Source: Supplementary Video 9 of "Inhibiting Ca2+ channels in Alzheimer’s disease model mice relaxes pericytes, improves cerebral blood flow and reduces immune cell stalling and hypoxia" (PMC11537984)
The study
The authors image small blood vessels in the brain of living mice, including APP NL-G-F knock-in mice, a model of Alzheimer's disease (AD). They study what controls capillary diameter and blood flow, and how blood cells pass through the capillaries.

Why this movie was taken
It is part of a set that follows labelled white blood cells inside cortical capillaries of AD mice. In vivo two-photon imaging of the barrel cortex, seen through a cranial window; such recordings were made in a single plane at 2 frames per second, in mice under urethane anaesthesia. Red: Texas Red dye in the blood plasma, which fills the vessel lumen; blood cells without label exclude the dye and show as dark gaps. Green: neutrophils, labelled with a low intravenous dose of fluorescent anti-Ly6G antibody. AV: ascending venule, from which the filmed capillary branches. A text card opens the movie; a clock in seconds is printed on the frames (59.5 s in the last). Scale bar 10 µm. No drug treatment is stated.

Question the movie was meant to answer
How do neutrophils move through a capillary next to a venule in an AD mouse, and how does their size compare with the width of the vessel?

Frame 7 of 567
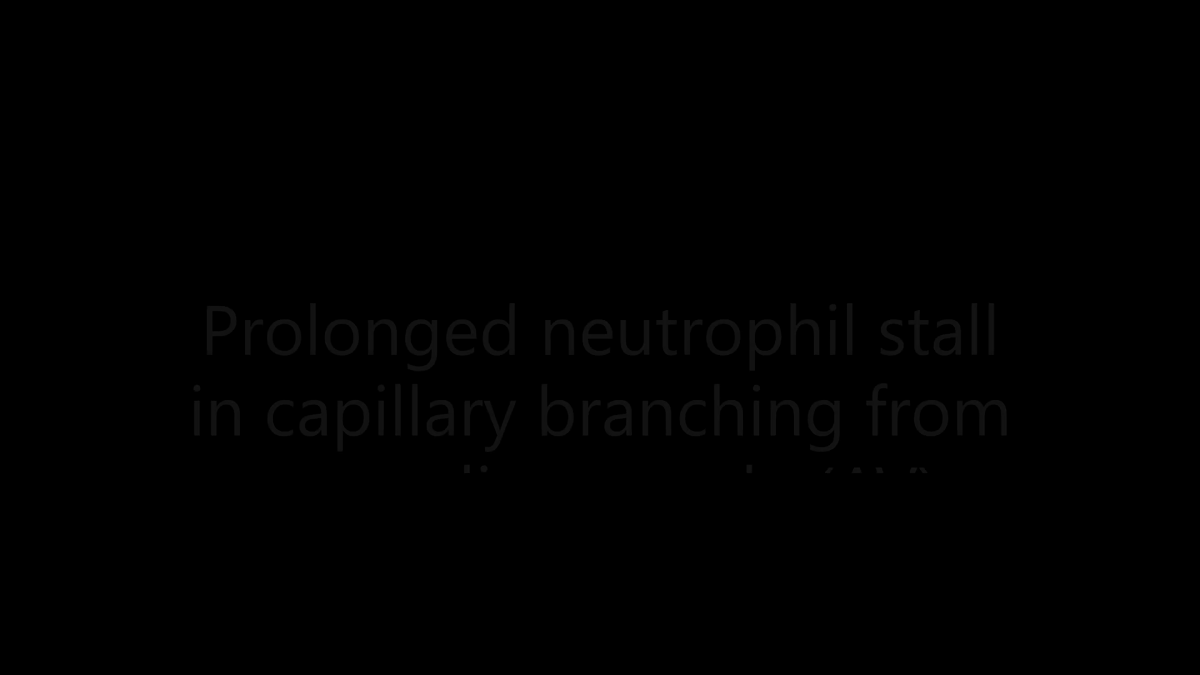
Cortical capillaries carry blood from arterioles to the ascending venule, which drains it back toward the brain surface. Each is an endothelial tube only a few micrometres wide, wrapped by pericytes that, in other work, can narrow it by contracting. Red cells fold easily and normally pass in single file, delivering oxygen. A neutrophil is larger, with a stiffer cortex and a lobed nucleus, so it must squeeze into an elongated shape to get through, and it can also bind adhesion molecules on the endothelium. Because the lumen is so narrow, one stuck neutrophil can hold up the cells behind it; in other AD-model mice, blocking neutrophil adhesion with anti-Ly6G improved cortical flow, which is why the low labelling dose here matters.

The recording asks whether neutrophils, marked by anti-Ly6G, slow or stop in a capillary near its venule in an AD mouse. Texas Red plasma will outline the lumen and show unlabelled blood cells as gaps, so cell size can be compared with vessel width.

No vessel or cell is visible yet: the frame holds only the opening card, which announces a prolonged neutrophil stall in a capillary branching from the venule. That is the authors' description, still to be tested against the images, and the present state of flow is unknown.

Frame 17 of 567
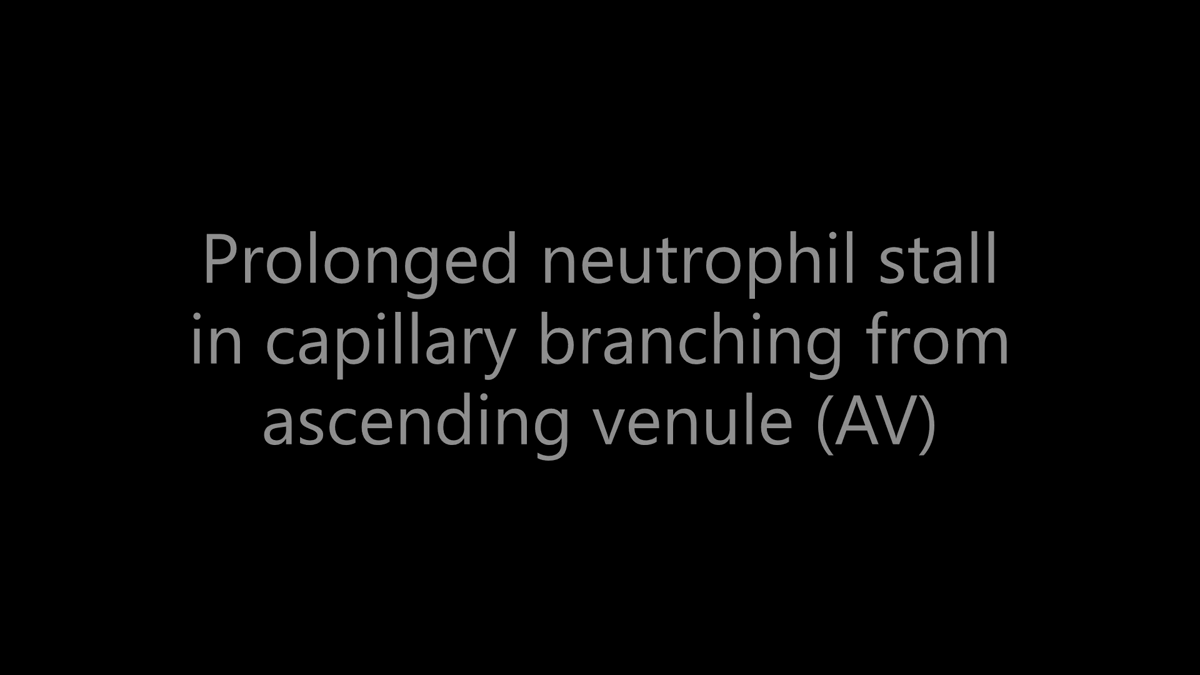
No vessel, plasma or neutrophil has appeared yet; the opening card is still fading in, so nothing can be said about flow or about how a cell behaves over this interval.

The title, now readable in full, does fix the anatomy: the stall is said to lie in a capillary joining an ascending venule, at the draining end of the bed. "Branching" describes the geometry, since blood in such a segment should normally run from the capillary into the venule. A neutrophil held there would sit just short of a much wider vessel, and would probably slow the whole unbranched segment upstream of it, while neighbouring branches could still carry blood around it. A tight lumen and adhesion to the endothelium could each hold the cell; comparing its width with the Texas Red-filled lumen on either side will help to weigh them, though it cannot by itself exclude adhesion.

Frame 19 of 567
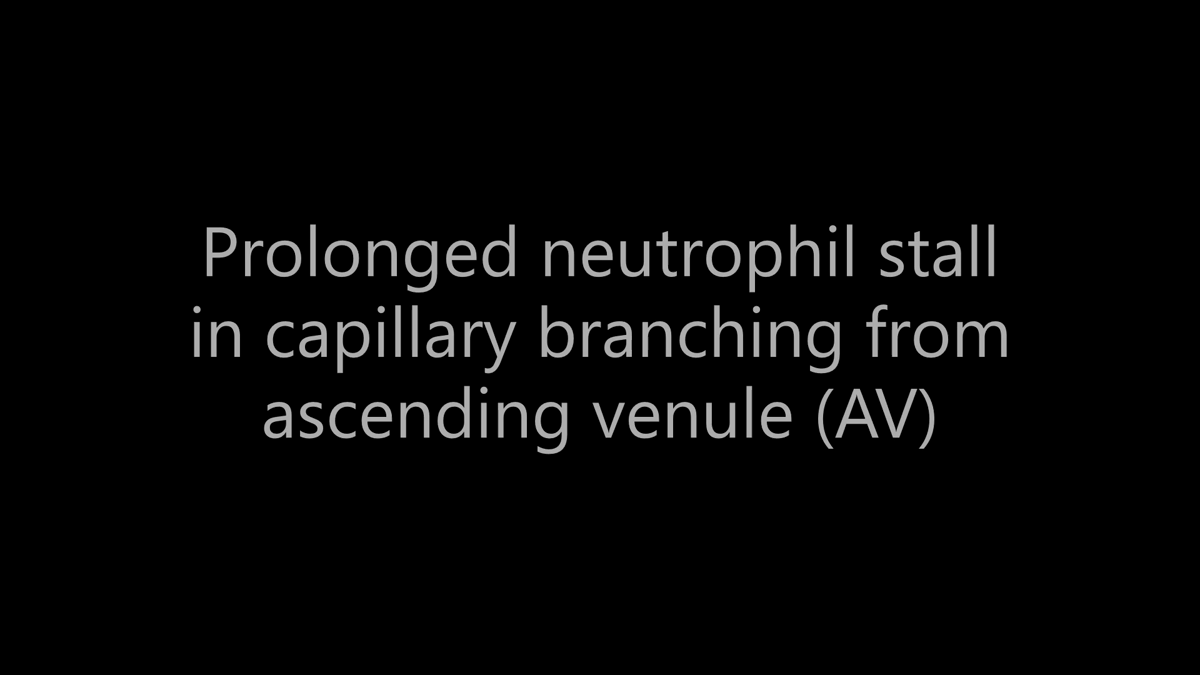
The capillary, its venule and the neutrophils are still out of sight: only the title card is shown, so this interval says nothing about flow or about whether a cell is stuck.

Once the vessel appears, the word "prolonged" can be tested by whether one Ly6G-labelled cell holds the same position along the capillary wall over many seconds of the printed clock. Unlabelled blood cells would add a second test: if their dark gaps in the Texas Red plasma also stand still in that segment, the neutrophil is probably plugging it, whereas blood that keeps streaming through the segment would mean that the cell is held at the wall while the lumen stays partly open.

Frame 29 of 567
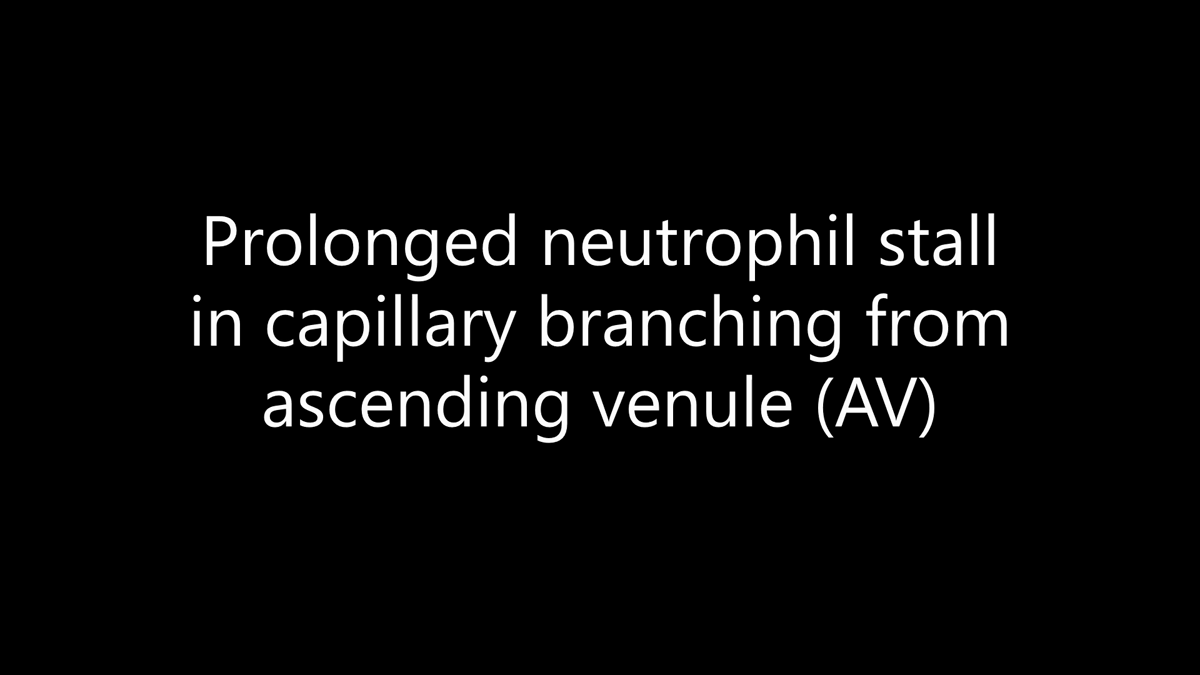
The capillary and its neutrophils are still not in view: only the title card is shown, so this interval gives no evidence about flow or a stall.

The normal speed of the blood decides how flow will look. In other work, blood in mouse cortical capillaries close to the venules moves at about 0.8 mm/s (PMC10362155), so at 2 frames per second a freely moving cell would travel several hundred micrometres between images and could not be followed. A moving red cell also looks shorter than it is when the laser scans against its motion, and longer when the laser scans with it (PMC6610068). Brisk flow would therefore appear as bars that change from image to image. Only gaps of full cell length that hold their place, or creep along over several images, would mean that the blood in that segment has nearly stopped.

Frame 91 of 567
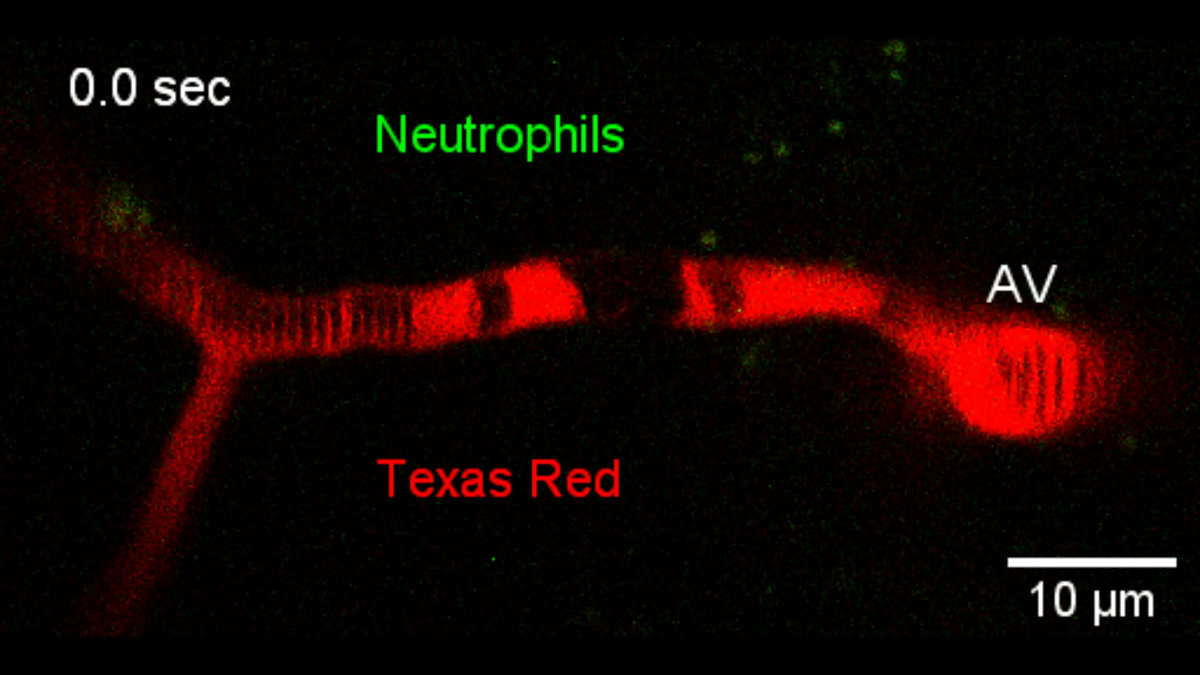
Flow through this capillary was probably changing speed as the recording began, with no labelled neutrophil in view. Near the upstream fork, and inside the venule, the Texas Red plasma is cut by fine, closely spaced dark bars, much narrower than a red cell, as expected when many unlabelled cells pass while the scan builds up the image. Nearer the venule, long plasma stretches alternate with broader gaps. No branch is seen between these two parts, so blood must pass through both at nearly the same rate; the difference is probably one of time, with slower flow while the venular half was scanned.

One gap spans the whole lumen for about 6 µm and excludes the plasma almost completely. It carries no clear Ly6G signal, so it could be packed red cells or another white cell type, although a weakly labelled neutrophil is possible. If it is moving, its length is not the true cell length.

The lumen is roughly 3 to 4 µm wide, so a neutrophil would have to elongate considerably. The faint Ly6G-channel specks outside the vessels are probably tissue autofluorescence; the patch over the upstream branch is uncertain.

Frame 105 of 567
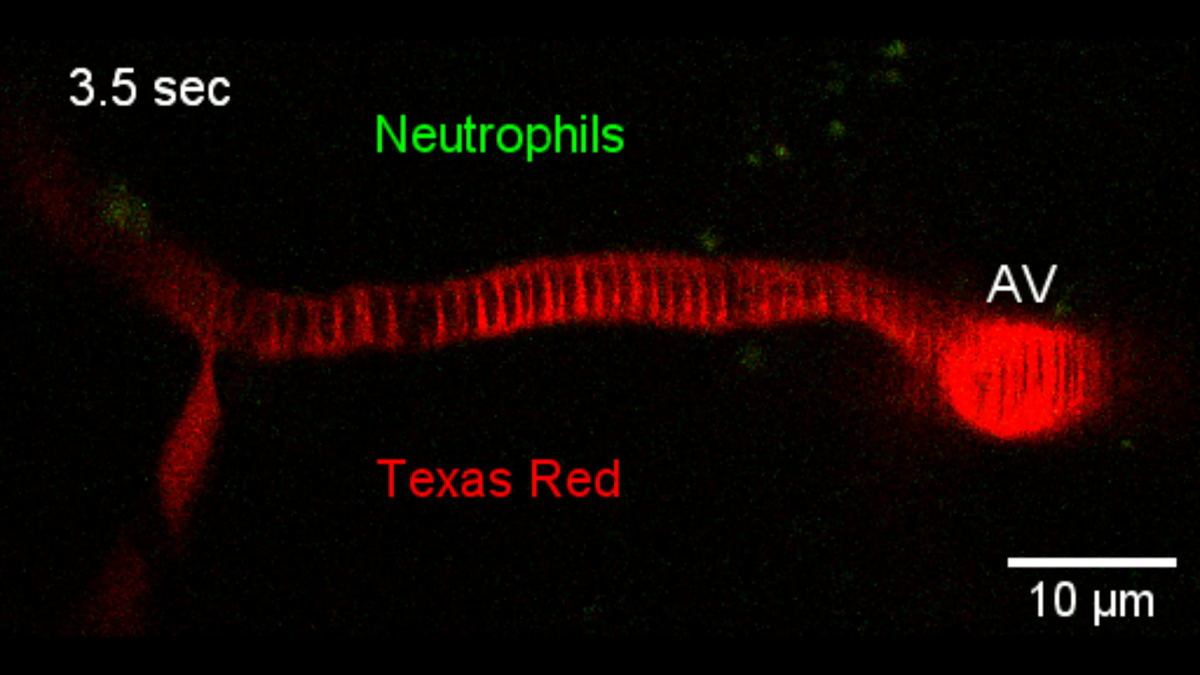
Blood is running briskly through the capillary into the ascending venule, and no neutrophil is holding it up. The wide gap that spanned the lumen at 0.0 s is gone by 0.5 s, so it was a passing cell or cluster, or a momentary slowing of the stream. From then on, fine dark bars fill the segment and their pattern changes at every image, as expected when many unlabelled cells, probably red cells, pass during each scan. Bar width therefore reflects passage time more than cell size.

The side branch at the upstream fork alternates between unbroken plasma and slanted gaps. Its apparent pinching at 3.5 s is probably passing cells, not constriction, because its full width had returned at 1.5 and 3.0 s.

A thin Ly6G streak in the lumen at 1.5 s, seen once, could be a fast labelled cell, a fragment or noise. The patch over the upstream branch stays put while the blood keeps moving, so it is probably tissue autofluorescence, though a cell held at the wall remains possible.

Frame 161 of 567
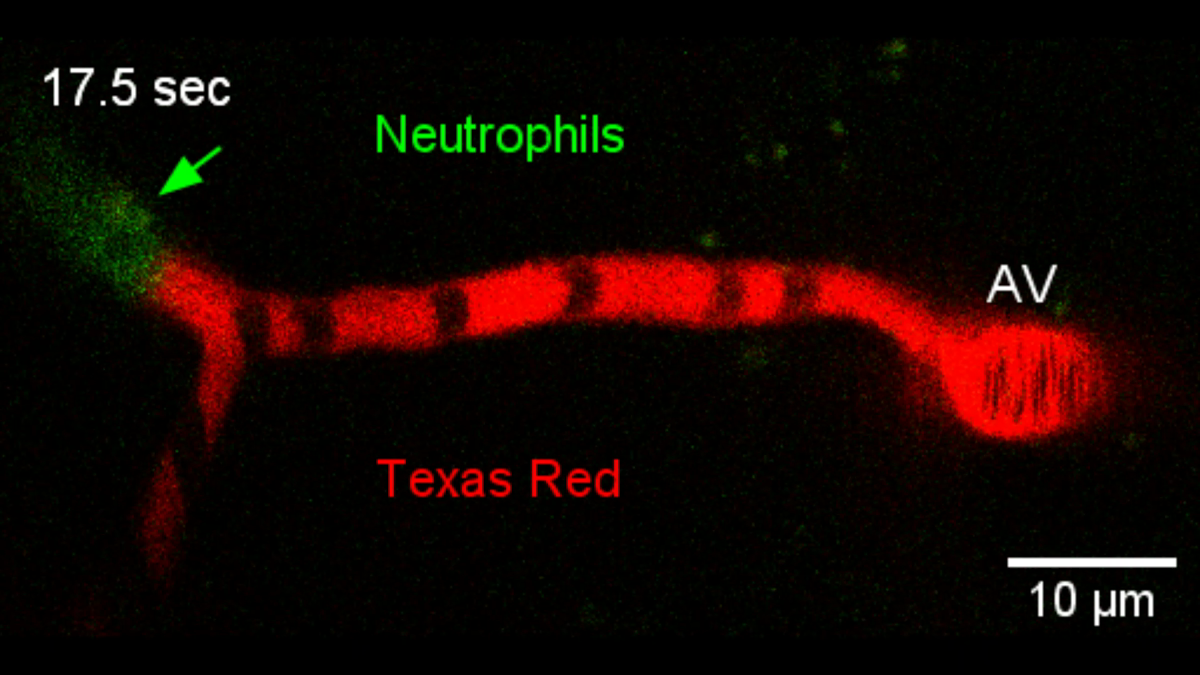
A Ly6G-labelled neutrophil has now entered the upstream branch just short of the fork, and blood ahead of it has slowed sharply. Dense, changing bars filled the capillary until 17.0 s, apart from a dip at 9.5–10.0 s. At 9.5 s plasma filled the fork end while fine bars ran nearer the venule; at 10.0 s this was reversed, with a lumen-wide, unlabelled gap near the venule. One brief slowing would explain both if each image is scanned from the venule toward the fork, against the flow. An unlabelled white cell or packed red cells could have caused it.

By 17.5 s long plasma stretches are broken by about six gaps, mostly 1.5–2 µm long. A red cell squeezed into this lumen should be longer, so these are probably single red cells, slowed but still moving, and foreshortened by the scan. Slanted gaps show that the side branch also moves, probably toward the fork. The venule keeps its fine bars, so the slowing is local.

The neutrophil reaches at least 8 µm along the branch and looks wider than the lumen ahead, though it is blurred. One image cannot yet show a stall. The stationary patch was there before it, so was probably not this neutrophil. Ly6G streaks about 0.3 µm wide at 4.5 and 5.5 s are probably fast labelled fragments or antibody clumps.

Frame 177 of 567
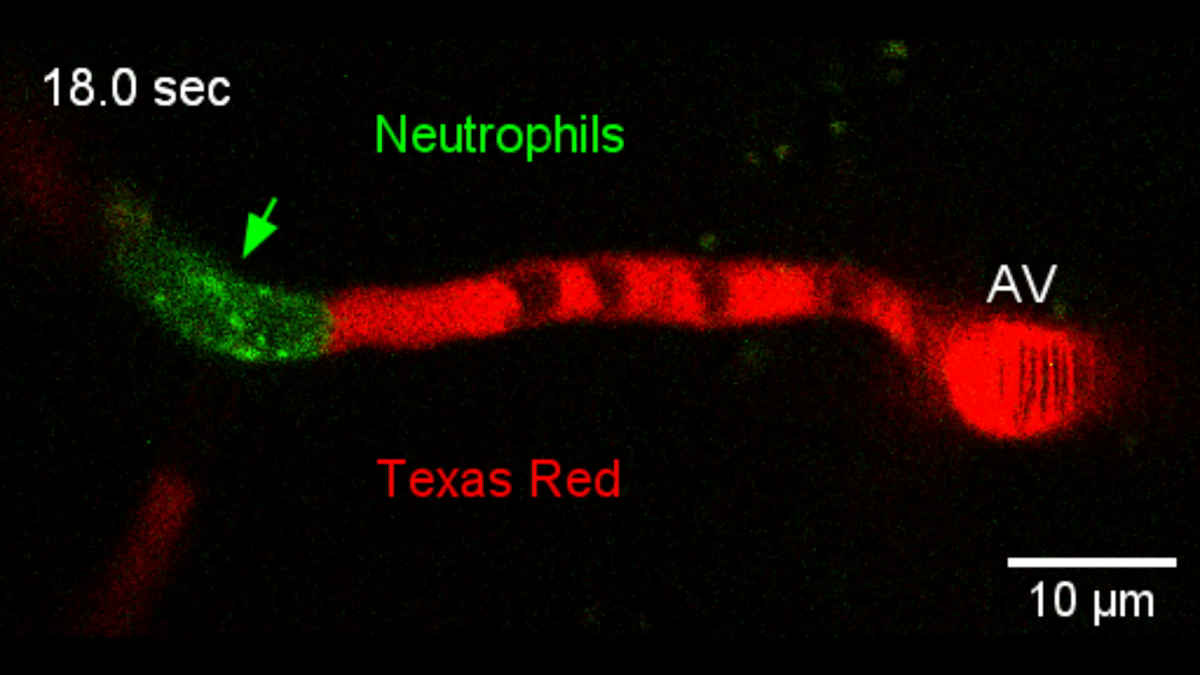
The neutrophil is squeezing forward rather than stalling: in 0.5 s its front advanced about 10 µm, to roughly 5 µm past the fork in the capillary toward the venule. At roughly 20 µm/s, this is far below the usual speed of capillary blood. The cell is bent into a sausage about 14 µm long and 4 to 5 µm wide, filling the lumen, with no plasma visible alongside it. Its blunt front matches the plasma column, so it is probably acting as a slow piston, its stiff body and wall friction limiting flow.

The four gaps ahead are 1.5–3 µm long, still shorter than a squeezed red cell should be, so they were probably still moving when the downstream half was scanned. Whether they are the cells seen at 17.5 s is unknown. Blood there has outrun the neutrophil, probably because the side branch added plasma and cells before its mouth was covered.

That branch is now dark for several micrometres near the fork, and its plasma ends in a blunt edge instead of the slanted edges of moving cells. Blood cells are therefore probably held still there, against the neutrophil. Bright Ly6G spots may be clustered antibody.

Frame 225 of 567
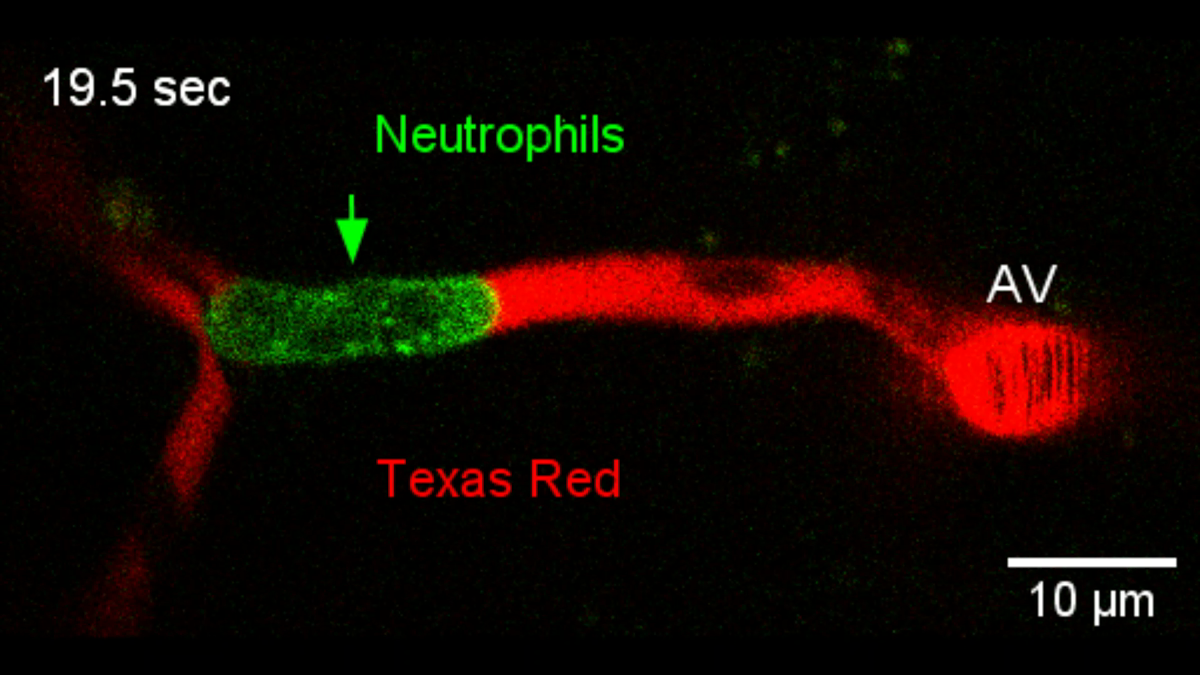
The neutrophil has braked hard just past the fork and now creeps, though it has not stopped. Its front advanced about 7–8 µm from 18.0 to 18.5 s, then only 1 µm or so per half second. The whole cell is now in the capillary, about 17 µm long and 4.3–4.4 µm wide at half its peak signal. On the same measure the plasma column ahead is 3.2–3.4 µm, so the cell is probably compressing the endothelial glycocalyx, stretching the wall, or both. The resulting friction could explain the braking; adhesion could add to it.

Flow ahead has nearly ceased: an unlabelled cell, probably a red cell, lies beside the wall and barely moves between 19.0 and 19.5 s, while the venule keeps its fine bars.

The cells in the side branch stayed trapped from 18.0 to 19.0 s, their boundary with the plasma hardly moving while the neutrophil covered the mouth. By 19.5 s its rear has cleared the fork, plasma links the two branches, and the side branch shows slanted gaps again, angled as during brisk flow. Its blood is therefore probably moving toward the fork and, with the capillary plugged, turning back up the other branch. The stationary patch remains after the neutrophil's departure, supporting tissue autofluorescence.

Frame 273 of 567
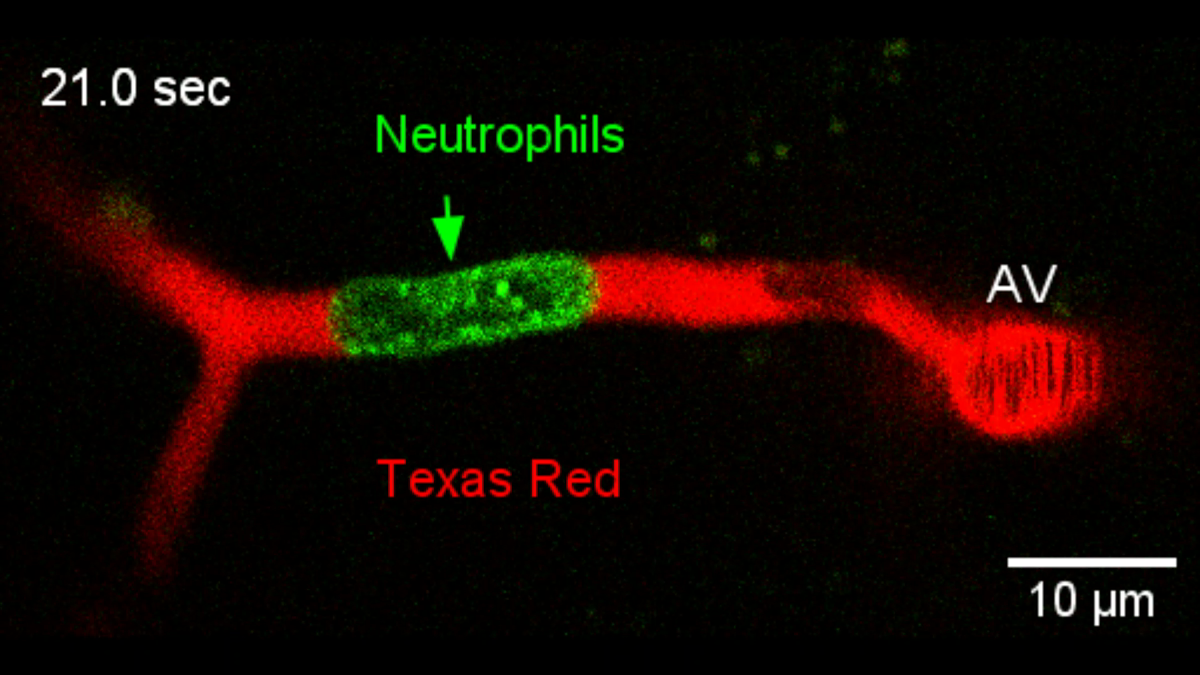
The neutrophil has broken out of its creep and is moving again, in a jerk rather than steadily. Its front gained only about 0.8 µm per half second until 20.5 s, then about 4 µm by 21.0 s. The unlabelled cell ahead, 5–6 µm long and probably a red cell, copies this rhythm, nudging forward and then shifting 3–4 µm. This supports the slow-piston reading: the neutrophil plugs the lumen, so the column ahead moves largely as it moves.

The rear advanced more than the front, so the cell looks about 1 µm shorter. Motion against the scan could account for much of this; elastic recoil or active contraction could add to it. The release could reflect a passed tight spot, broken adhesive bonds or a rise in driving pressure.

Behind it, gap-free plasma fills a lumen about 3.5 µm wide, still narrower than the cell, so any wall stretch or glycocalyx compression has probably relaxed quickly. At 20.0 s slanted gaps still show side-branch blood moving, probably toward the fork, and at 20.5 s a drawn-out gap in the upstream branch fits blood being turned back along it. The venule keeps its fine bars.

